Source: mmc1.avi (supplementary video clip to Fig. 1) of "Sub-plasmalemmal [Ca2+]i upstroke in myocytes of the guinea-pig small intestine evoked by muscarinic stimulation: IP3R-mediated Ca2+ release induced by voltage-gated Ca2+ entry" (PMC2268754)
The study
The authors isolate single smooth muscle cells from the longitudinal muscle layer of the guinea-pig ileum, stimulate their muscarinic receptors with carbachol, and ask which calcium channels and stores shape the calcium response.

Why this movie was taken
It combines fast confocal calcium imaging with perforated-patch recording of membrane potential in one cell. Left: an x-y confocal slice (below 1.2 µm thick) of a cell loaded with the calcium indicator fluo-4. Colour codes fluorescence relative to before stimulation (F/F0); magenta is about baseline, and colours shift as calcium rises (no colour bar shown). Right, top: membrane potential in mV. Right, bottom: F/F0 averaged over the whole slice (green) and over selected regions of the cell (red); dashed line, F/F0 of 1. Traces are drawn as the movie plays. Carbachol (10 µM) came from a nearby micropipette, probably as a 60-ms pulse (matched from the traces, not labelled). Images are about 54 ms apart. The short black bar is unlabelled; no clock or spatial scale is printed.

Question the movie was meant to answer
Where and when does calcium change in the cell after carbachol, and how does this relate to membrane potential?

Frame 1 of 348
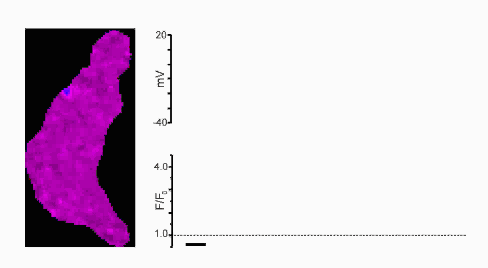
This single longitudinal smooth muscle cell from guinea-pig ileum normally contracts when enteric nerves release acetylcholine; carbachol will stand in for that transmitter. In ileal muscle generally, M2 and M3 receptors together open TRPC-type cation channels that depolarize the membrane, which in turn opens L-type calcium channels and lets calcium in. M3 receptors also act through Gq and phospholipase C to make IP3, which releases calcium from the sarcoplasmic reticulum; ryanodine receptors can amplify either source. Calcium then binds calmodulin and activates myosin light-chain kinase. Recording voltage and fluo-4 together asks which route leads: calcium rising in step with depolarization and spikes would favour entry, whereas a rise that starts locally without a matching voltage change would favour store release.

The cell is at rest now. Fluo-4 sits near F/F0 of 1 through almost the whole slice, so pumps and exchangers are holding cytosolic calcium low and steady. One tiny patch against the plasma membrane, toward one end of the cell, is modestly raised. It could be a spontaneous release event where the reticulum lies close to the membrane, but a single frame cannot exclude noise. No voltage has been drawn yet, so the resting potential is still unknown.

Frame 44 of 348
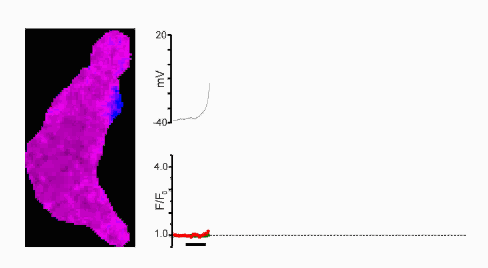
The membrane is now depolarizing, and calcium is only beginning to follow. After resting at about -38 mV, the cell depolarizes slowly at first, then steeply to about -13 mV. That slow foot probably reflects carbachol-gated cation current, and the steepening suggests L-type channels opening regeneratively, although neither current is isolated here. When the foot begins, fluo-4 is still flat. By the steep phase the selected regions have edged above F/F0 of 1, while the slice average has barely moved.

The first clear rise lies under the plasma membrane on the concave side, toward one end, with a fainter increase along other edges and in that end. Voltage leading a peripheral rise favours calcium entry. The stronger patch could be clustered L-type channels or ryanodine receptors in nearby reticulum amplifying the entry; early IP3-driven release remains possible.

The resting patch on the opposite edge lasted only about two images, shifting slightly along the membrane before it faded. That brief life suits a spontaneous release event, though it is close to the noise, and the response did not start there.

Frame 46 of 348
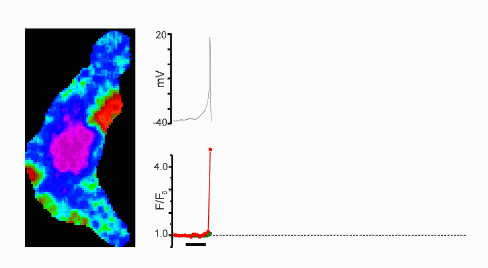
The cell has fired an action potential, and calcium has jumped beneath much of the plasma membrane within a single image interval, about 54 ms. Voltage overshoots to nearly +20 mV and is already back near -40 mV. L-type channels probably carry the upstroke; the fast repolarization suggests potassium channels, likely including BK channels sensing both voltage and local calcium.

Fluo-4 rises along both edges and into both ends, but most strongly at the site that led on the concave side, with a second focus on the convex side and weaker ones beyond it. The selected-region trace reaches about 4.7. Nearly all the cytoplasm in the slice is already above baseline, so the flat slice-average trace must be drawn about one image late and does not show a lag in the cell. Spike-driven entry explains the timing; the few intense foci suggest that ryanodine receptors in nearby reticulum amplify it, although clustered L-type channels or IP3 receptors sensitized by carbachol could contribute.

A sharply bounded central oval stays near baseline. It is probably the nucleus, which has no reticulum inside and receives calcium later by diffusion.

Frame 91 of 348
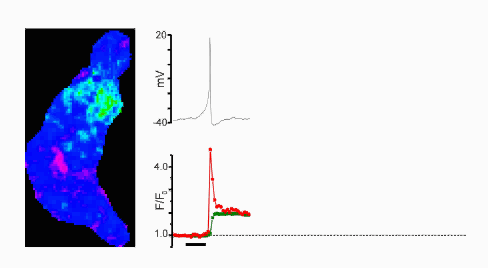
Calcium entered by the spike is now spreading and being cleared, while a few membrane sites keep releasing it. The selected-region trace collapses from about 4.7 to 2.2 within a few images, yet the slice as a whole stays near 2, having reached that level with the spike itself. A falling edge, a filling centre and a nearly steady total mean that subplasmalemmal calcium diffuses inward and binds buffers faster than pumps remove it. The nuclear region loses its sharp boundary and rises to the surrounding level over roughly half a second, fitting delayed diffusion, although a small off-centre patch stays low.

The convex-side spike foci disappear, but the concave-side focus persists, flares at the membrane more than once and extends across the cell near that end. The convex membrane of the same end also flares briefly twice, at the stretch where the resting patch appeared, so that patch probably marked a real release site. Voltage meanwhile dips to about -42 mV, probably through potassium channels, and returns to about -37 mV without another spike. Local flares without matching depolarization point toward reticulum release, perhaps through carbachol-sensitized IP3 receptors with ryanodine receptors, though residual cation or L-type entry could contribute.

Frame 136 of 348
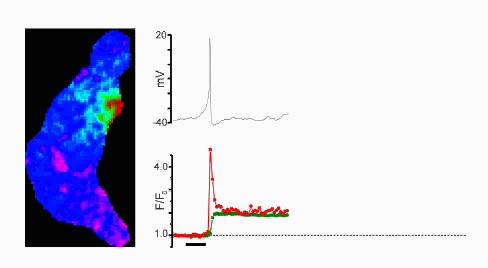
The cell now holds a polarized calcium signal, with one subplasmalemmal site releasing repeatedly while most of the rest slowly recovers. Over roughly a second the concave-side focus flares at least five times, about 0.15 to 0.3 s apart, each time with a graded halo that fits diffusion into buffered cytosol. The selected-region trace flickers around 2 to 2.3, while the slice average drifts just below 2 and the far end drops back toward baseline in patches, so clearance by SERCA, plasma-membrane pumps and exchangers slightly outpaces supply.

The focus is not the only active site. The convex membrane opposite it brightens again, and two neighbouring spots on the convex flank of the otherwise recovering half each flash for one image. Such brief, separate events look like local reticulum release, as IP3 or ryanodine receptor clusters would produce.

The early flares come while voltage is nearly flat between about -37 and -39 mV, which further favours release, though steady local entry may refill the store. Voltage then wavers and creeps to about -34 mV. Calcium is known to potentiate the muscarinic cation current, so these events may be helping to depolarize the cell.

The off-centre low patch keeps its shape, so slow diffusion no longer explains it well; it may be a compartment whose dye does not report cytosolic calcium.

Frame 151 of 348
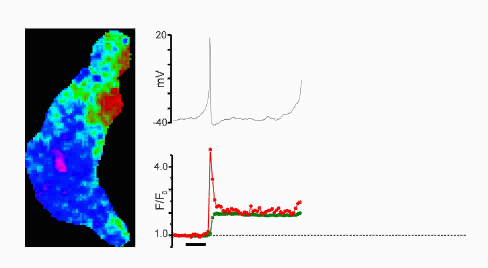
The cell is approaching a second action potential, and calcium is rising under much of the membrane again. Voltage climbs slowly from about -34 to -24 mV, then sharply to about -11 mV, repeating the foot and steep phase of the first response. Sustained muscarinic cation current probably supplies the ramp, and L-type channels the steepening, with no overshoot yet.

The concave-side focus first fades while voltage keeps creeping up, which weakens my suggestion that its calcium drives the depolarization moment by moment. It then re-forms and extends inward before calcium rises elsewhere. During the steep phase, fluo-4 rises along the membrane of the neighbouring end, where a second strong site appears, and in the far end. That wider rise fits voltage-gated entry; the focus probably adds reticulum release, made easier by IP3 or ryanodine receptors.

The selected regions reach about 2.4, and about half of the slice has risen, mostly along the membrane and in the two ends, while the nuclear region has scarcely changed. The entry is therefore already widespread but still peripheral. The off-centre low patch persists unchanged.

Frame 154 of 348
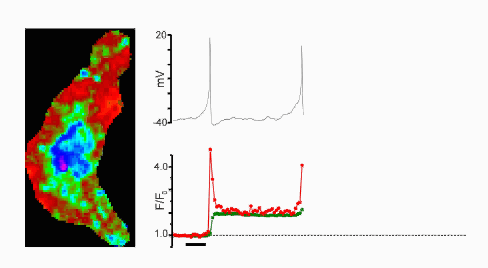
The cell has fired its second action potential, and calcium has risen through most of the peripheral cytoplasm within roughly one image interval. Voltage peaks near +12 mV and is already back to about -34 mV, again suggesting L-type channels for the upstroke and potassium channels for repolarization.

The concave-side focus is still strong, but the convex membrane, quiet just before the spike, now rises nearly as much, with no front seen travelling from the focus. That timing favours voltage-gated entry around the cell, probably amplified by ryanodine receptors; IP3 may lower the threshold for release.

The selected regions climb from about 2.4 to 4.1, a smaller step than the first spike's. Partly emptied stores, L-type inactivation or fluo-4 nearing saturation could explain this. The slice as a whole is already near 3, because its average trace is drawn about one image late, so most of this spike's calcium arrived at once in the cytoplasm.

Only the central region stays behind, supporting its identity as the nucleus. The persistent low patch lies within it, so it may be a nuclear structure or a spot of bright resting dye.

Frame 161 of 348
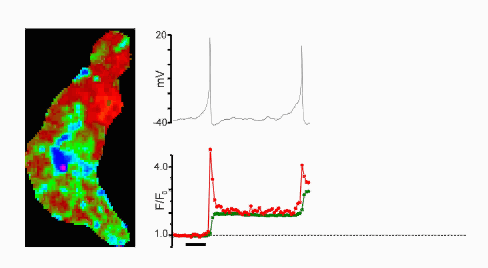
The cell has repolarized, and calcium is redistributing inward while the concave-side focus holds its high level. Voltage falls to about -41 mV, probably through potassium channels, where few L-type channels should stay open. The slice as a whole stays near 3, the level it reached with the spike; the late-drawn average trace only now catches up at about 2.9. The selected regions fall from 4.1 to 3.3 and the periphery declines as the nuclear region fills, so calcium is mainly moving from edge to centre rather than being added.

The convex membrane fades while the focus stays high and joins raised cytoplasm around it. That contrast at one shared voltage again favours local reticulum release, probably through IP3 and ryanodine receptors, although slower local clearance could contribute.

Both signals settle higher than after the first spike, so the second calcium load adds to one not yet cleared; busy pumps and buffers may also slow recovery.

The nuclear region fills mainly on its concave side, leaving a low strip around the persistent patch.

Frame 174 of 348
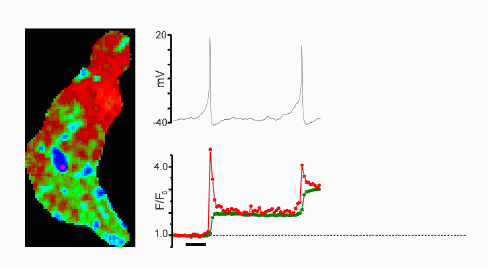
The cell is holding a high, uneven calcium load while its membrane recovers from the afterhyperpolarization. Over about 0.3 s, voltage drifts from about -41 to -37 mV, probably as potassium channels close and muscarinic cation current persists, as after the first spike.

The selected regions ease from about 3.3 to 3.1 while the slice average stays near 3.0. The nuclear region keeps filling until it matches the cytoplasm around it, so edge-to-centre gradients have largely evened out. The cell still has a gradient along its length: calcium stays high at the concave-side focus and fills a little more of the adjoining end, while the opposite end loses some of its raised patches. Local reticulum release around the focus probably offsets clearance there, although slower uptake or extrusion could also preserve the difference. Near the far end, low spots persist along the concave membrane, perhaps where superficial reticulum and plasma-membrane pumps remove calcium fastest.

The low strip in the nuclear region narrows but stays continuous with the compact patch, so incomplete filling may not be its whole explanation.

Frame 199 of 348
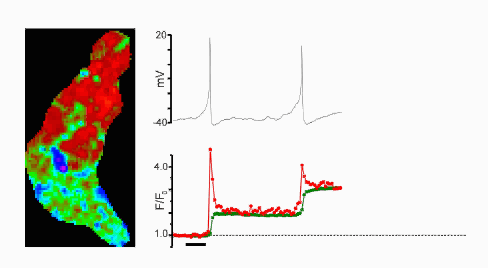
The cell is slowly depolarizing again while its calcium load divides along its length. Over roughly 0.5 s, voltage climbs from about -37 to -33 mV, probably on persisting muscarinic cation current as potassium channels close. The selected regions briefly recover to about 3.3 and then meet the slice average near 3.1, so no subplasmalemmal calcium rise accompanies this ramp.

The steady average conceals opposing changes. The end containing the focus stays high, and the concave side of the nuclear region keeps gaining until it exceeds the cytoplasm around it, while the opposite end declines in patches, especially along its membrane. Continued reticulum release, perhaps through IP3 receptors, probably sustains one half; the other may have less release or stronger SERCA uptake and extrusion. The nuclear excess may mean calcium leaves the nucleus slowly, although fluo-4 can behave differently there.

The low strip persists, bordering the filling region and joining the compact patch. It may mark the nuclear edge, where dye held in perinuclear organelles would blunt F/F0.

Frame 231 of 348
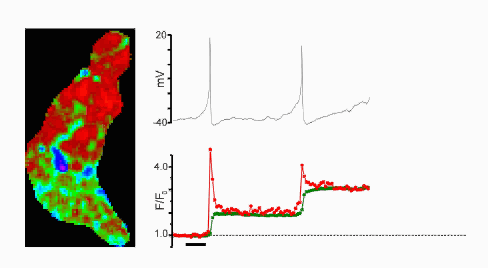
The cell is ramping toward the second spike's threshold range, and its opposite end starts to regain calcium as it does so. Over roughly 0.7 s, voltage climbs from about -33 to -23 mV, pausing briefly and steepening at the end. After the first spike the membrane lingered near -38 mV; this time it depolarizes almost continuously. Muscarinic cation current may be larger now, perhaps potentiated by the higher cytosolic calcium, with L-type channels starting to contribute.

The selected regions and slice average stay together near 3.1, so release and entry roughly balance uptake and extrusion overall. The focus-bearing end remains highest without a clear new flare, so a fresh burst there is not needed for this ramp. The end opposite the focus had been declining; it levels off and then climbs slowly over about half a second, joined by the convex flank, as voltage passes about -30 mV. A gradual rise in step with depolarization, away from the focus, fits early voltage-gated entry, although slower uptake into a refilled store could add to it.

The low strip and compact patch keep their outline, further favouring a fixed nuclear-edge or perinuclear structure over incomplete diffusion.

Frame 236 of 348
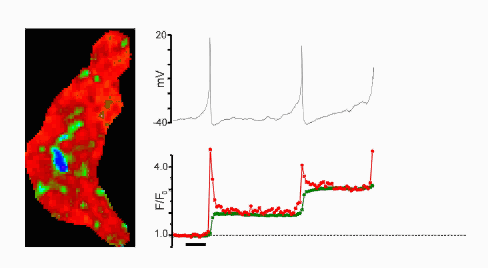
The cell is firing a third time, and calcium has jumped along its whole length within about two image intervals. Voltage climbs from about -23 to -2 mV, probably as L-type channels open regeneratively; this spike is much smaller than the first two. The first half of that climb brings only a small calcium rise; the steep half lifts the selected regions from about 3.3 to 4.7.

The end opposite the focus, which had been lowest, keeps gaining calcium as voltage steepens and nearly catches up, with no front crossing from the focus. This supports voltage-gated entry, as suspected in the last note, probably amplified by ryanodine receptors. The focus is again among the highest regions, though small patches there may exceed the colour scale.

The slice as a whole rises to about 3.6 in the same image, although the late-drawn average trace still shows 3.2. The nuclear region gains least, so inward spread again lags there. Reaching 4.7 also argues that fluo-4 saturation did not limit the second peak. The nuclear-region strip and compact patch persist.

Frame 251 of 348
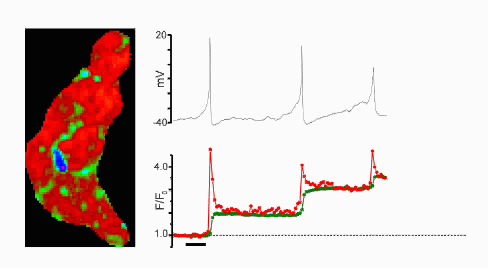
The cell has repolarized, and its third calcium load is evening out between edge and interior. Voltage settles flat near -35 mV without the earlier dip to about -41. A smaller spike probably recruits fewer potassium channels, while persistent muscarinic cation current holds the membrane up.

The selected regions fall from 4.7 to about 3.6, meeting the slice average, which holds near 3.6. The periphery declines while the nuclear region rises slightly above it, again suggesting inward spread. The average gained only about 0.5 from this spike, versus about 1 per earlier spike. L-type inactivation during the long ramp and high calcium, or emptier stores, could explain this. Fluo-4 compression is a weaker explanation, because a companion recording of the same cell reaches an average F/F0 of about 6.6.

Around the concave-side focus the brightest patches shrink, but that end stays high. The opposite end starts to decline, and a low band now joins the nuclear region to the concave membrane, perhaps marking strong local uptake or extrusion.

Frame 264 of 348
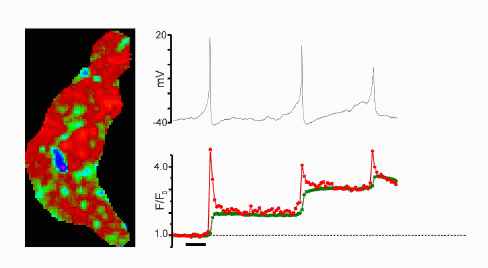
The cell is now clearing calcium faster than it supplies it, the first clear net fall across the slice. Over roughly 0.3 s, the slice average drops from about 3.6 to 3.4 and the selected regions from 3.6 to 3.2, below the average. With those regions falling first, and low patches enlarging along the opposite end's edges, beside the nucleus on the concave side and at one convex site toward the focus-bearing end, removal at the periphery probably leads, through plasma-membrane pumps, exchangers and superficial SERCA.

Voltage sags from about -35 to -37 mV, whereas it drifted upward after both earlier spikes. Muscarinic cation current is probably waning as the carbachol pulse disperses or receptors desensitize, though calcium-activated potassium current could contribute. IP3 may be falling too: the focus area loses calcium apart from a small brightening at its membrane in the last image, which could be a weak release or noise.

The concave-side nuclear region also stays high, framed by the low strip and band, as expected if calcium must diffuse out of the nucleus to reach pumps.

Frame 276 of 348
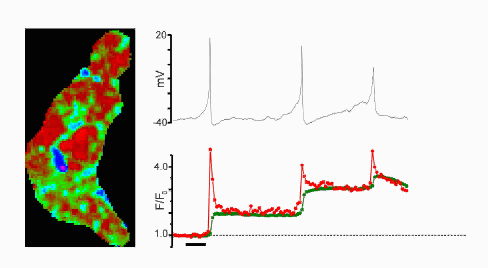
The cell is clearing its cytosol while the nucleus holds on to calcium, the reverse of the lag seen when calcium first rose. Over roughly 0.3 s the slice average falls from about 3.4 to 3.15 and the selected regions from 3.2 to just under 3. The high nuclear region shrinks little and becomes outlined by lower cytoplasm. This supports its nuclear identity: with no pumps inside, calcium must diffuse out, although fluo-4 can behave differently in nuclei.

The concave-side focus is now giving way. Its membrane edge drops first and becomes lower than the cytoplasm inside it, so release there has probably slowed enough for plasma-membrane pumps, exchangers and superficial SERCA to win. Falling IP3 would explain this, though an emptier store would too. The opposite end's cytoplasm beside the nucleus is broadly low, while parts of the convex flank remain high.

Voltage stays near -37 mV with only a small flicker, so this decline needs no further repolarization. Unlike after the earlier spikes, no new ramp is evident, consistent with waning cation current.

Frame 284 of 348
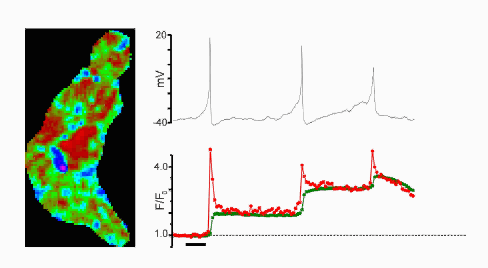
The cell's clearance now extends into the end that had held calcium longest, erasing much of the difference between its two halves. Over roughly 0.2 s the slice average falls from about 3.15 to just under 3 and the selected regions from just under 3 to about 2.7. The focus-bearing end breaks into intermediate and low patches, and the convex flank's high area shrinks. The concave edge brightens weakly for one image and then drops further, so any release left there is too small to slow the decline. This fits local supply no longer offsetting SERCA, plasma-membrane pumps and exchangers, probably because IP3 is falling or the store has less to give.

Low zones deepen at the concave membrane beside the nucleus and in the cytoplasm capping its focus-facing pole, where perinuclear reticulum may be taking calcium up. The nucleus dims only slightly, so it still empties more slowly than the cytoplasm.

Voltage dips slightly, from about -37 to -39 mV, with no new ramp, as expected if cation current has waned. Calcium remains well above baseline, so recovery is far from complete.

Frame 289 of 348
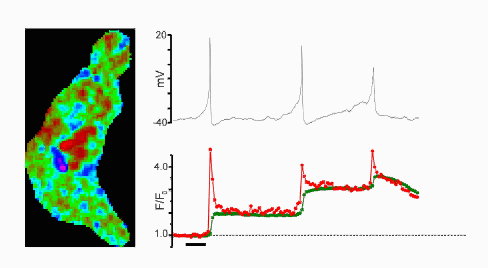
The nucleus is now visibly losing calcium as the surrounding cytoplasm clears. Over about 0.1 s, its high region narrows mainly from the side facing the concave membrane, where a lower margin opens, while the part closest to the low strip and the focus-facing pole stays highest. Shrinkage from an edge is what outward diffusion toward pumps would produce, and the low cytoplasm capping that pole spreads at the same time, probably through perinuclear SERCA uptake.

The rest of the cell continues to recover: the former focus end loses more of its high patches, and the convex flank thins to a narrow remnant. The slice average falls from just under 3 to about 2.9, but the selected regions barely drop, staying near 2.7. Calcium diffusing out from the interior may be partly replacing what peripheral pumps remove, although so small a difference could be noise.

Voltage returns from its small dip to about -37 mV with no local flare, so neither spiking nor release at the focus has resumed.

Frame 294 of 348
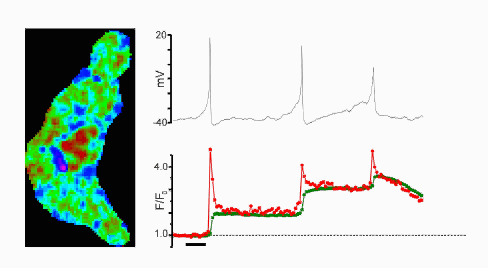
The cell keeps clearing its cytoplasm while the nucleus empties more slowly, so the nucleus stands out more sharply. The slice average falls from about 2.9 to just under 2.8 and the selected regions from about 2.7 to 2.5. That renewed drop weakens my idea that inward calcium was holding the selected regions level; the pause was probably noise.

The former focus end loses most of its remaining high patches, and low spots now line its concave membrane where release once dominated. Low cytoplasm also widens over the nuclear pole facing that end. Plasma-membrane pumps, exchangers and superficial SERCA probably act at the edge, and perinuclear SERCA around the nucleus. The nuclear signal dims and its brightest part near the low strip fades, as outward diffusion would produce.

Voltage edges up to about -35 mV, yet calcium continues to fall everywhere that matters, so any residual cation or L-type entry is too small to offset removal. This may be the start of another slow ramp, but so small a shift cannot show it.

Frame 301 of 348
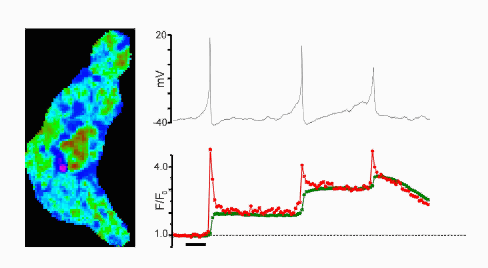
The cell is settling back toward rest, and the nucleus is now losing calcium throughout rather than only from its edge. Over about 0.15-0.2 s its highest patches fade to intermediate while its outline barely changes, as expected if calcium moves quickly within the nucleus but leaves more slowly through the envelope. Cytoplasm stays lower around it: low zones widen at the focus-facing pole and along the neighbouring concave membrane, probably through perinuclear SERCA and plasma-membrane extrusion. The convex flank's remaining high area dwindles and the opposite end declines broadly. The slice average falls from just under 2.8 to about 2.55, the selected regions from about 2.5 to 2.3.

Voltage slips back to about -38 mV, so the earlier rise to -35 was not the start of another ramp.

A small patch at the concave membrane of the former focus end flashes in one image and is gone by the last. It could be a brief reticulum release or noise; either way calcium did not spread from it, and removal still dominates.

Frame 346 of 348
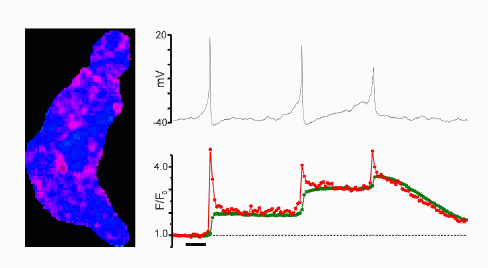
The cell has nearly restored its resting state: removal has outpaced supply for about a second, with no new spike or flare. Voltage only wavers around -38 mV, its pre-carbachol level, so cation current has probably largely ceased. The slice average falls from about 2.55 to 1.7 and the selected regions from 2.3 to about 1.65. The two nearly meet, so the lag between periphery and interior is disappearing as the load shrinks.

The nucleus empties last. Its high region fades and breaks up beside the low strip until it is barely above the cytoplasm, as expected if calcium leaks out toward SERCA and plasma-membrane pumps. The low strip and patch keep their place, again suggesting a fixed structure.

Near-baseline patches now spread most through the former focus end, while the opposite tip retains slightly more calcium, reversing the earlier gradient. Its depleted reticulum may be refilling through SERCA once release has stopped, although stronger local extrusion could do the same. Recovery is still incomplete.

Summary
Muscarinic receptors depolarize ileal muscle through cation channels. L-type channels then fire action potentials, while IP3 can release stored calcium. In this cell, about 7.4 s long by sample spacing, voltage rests near -38 mV, ramps up, and spikes at about 0.9, 3.2 and 5.0 s, peaking near +20, +12 and -2 mV. Each spike raises calcium through nearly all the cytoplasm within one or two images, stepping the slice to about 2, 3.1 and 3.6. The plotted average reaches these levels late because it is drawn about one image behind the pictures. Afterwards the edge falls and the nuclear region fills at a nearly steady total, so calcium diffuses inward.

Between the first two spikes, a subplasmalemmal focus on the concave side flares repeatedly at nearly constant voltage, and weaker, briefer events appear on the convex membrane, probably all releasing reticulum calcium. Before the third spike, the end opposite the focus slowly regains calcium as voltage ramps up. After it, voltage stays near -37 mV without another ramp. The cytoplasm clears, the nucleus empties last, and the average falls to about 1.7 by the end. Pumps and exchangers therefore outpace supply, probably because carbachol's drive wanes.

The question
The movie answers where and when clearly, but the mechanism only partly. Depolarization begins before calcium rises (frame 44). Each spike then brings a rapid rise at the periphery, first at preferred foci (frames 44-46), then nearly cell-wide (frames 154, 236), with no front travelling from the focus. Only the nuclear region clearly lags (frames 46-91, 154-174). This favours voltage-gated entry as the trigger, as does the gradual rise away from the focus during the third ramp (frames 204-231). Focal activity without matching voltage, at the concave focus and at convex sites (frames 64-136), favours added store release. The movie cannot separate L-type, IP3 and ryanodine-receptor contributions: no channel is blocked, the carbachol pulse is unmarked, the selected regions are not marked on the cell, and fluo-4 may respond nonlinearly, although a companion recording of the same cell reaches an average F/F0 of about 6.6.

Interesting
First, average calcium stays almost flat for about 2 s after the first spike and again after the second, then declines steadily after the third. Ongoing supply probably matched removal until carbachol's drive ended. I am confident of the pattern and moderately of the cause. Applying atropine or removing external calcium during a plateau should start the decline early, if receptor drive or entry sustains it.

Second, the focus leads the response yet becomes one of the earlier regions to clear, with only weak single-image brightenings left (frames 264-301). The same concave side also rises first in the companion recording, so the site is probably fixed. It may be a reticulum-membrane junction where release and uptake share a site. This is moderately likely. Store-calcium imaging with IP3- and ryanodine-receptor and SERCA blockers, plus staining of the same cell, would test it.

Third, the nuclear region appears to smooth the spikes, holding calcium after the cytoplasm falls (frames 264-331). This could favour calcium-dependent transcription. I am fairly confident of the delay, but the function is a guess. A nuclear stain with nucleus-targeted and cytosolic indicators, then CREB phosphorylation after spike trains, would test it.

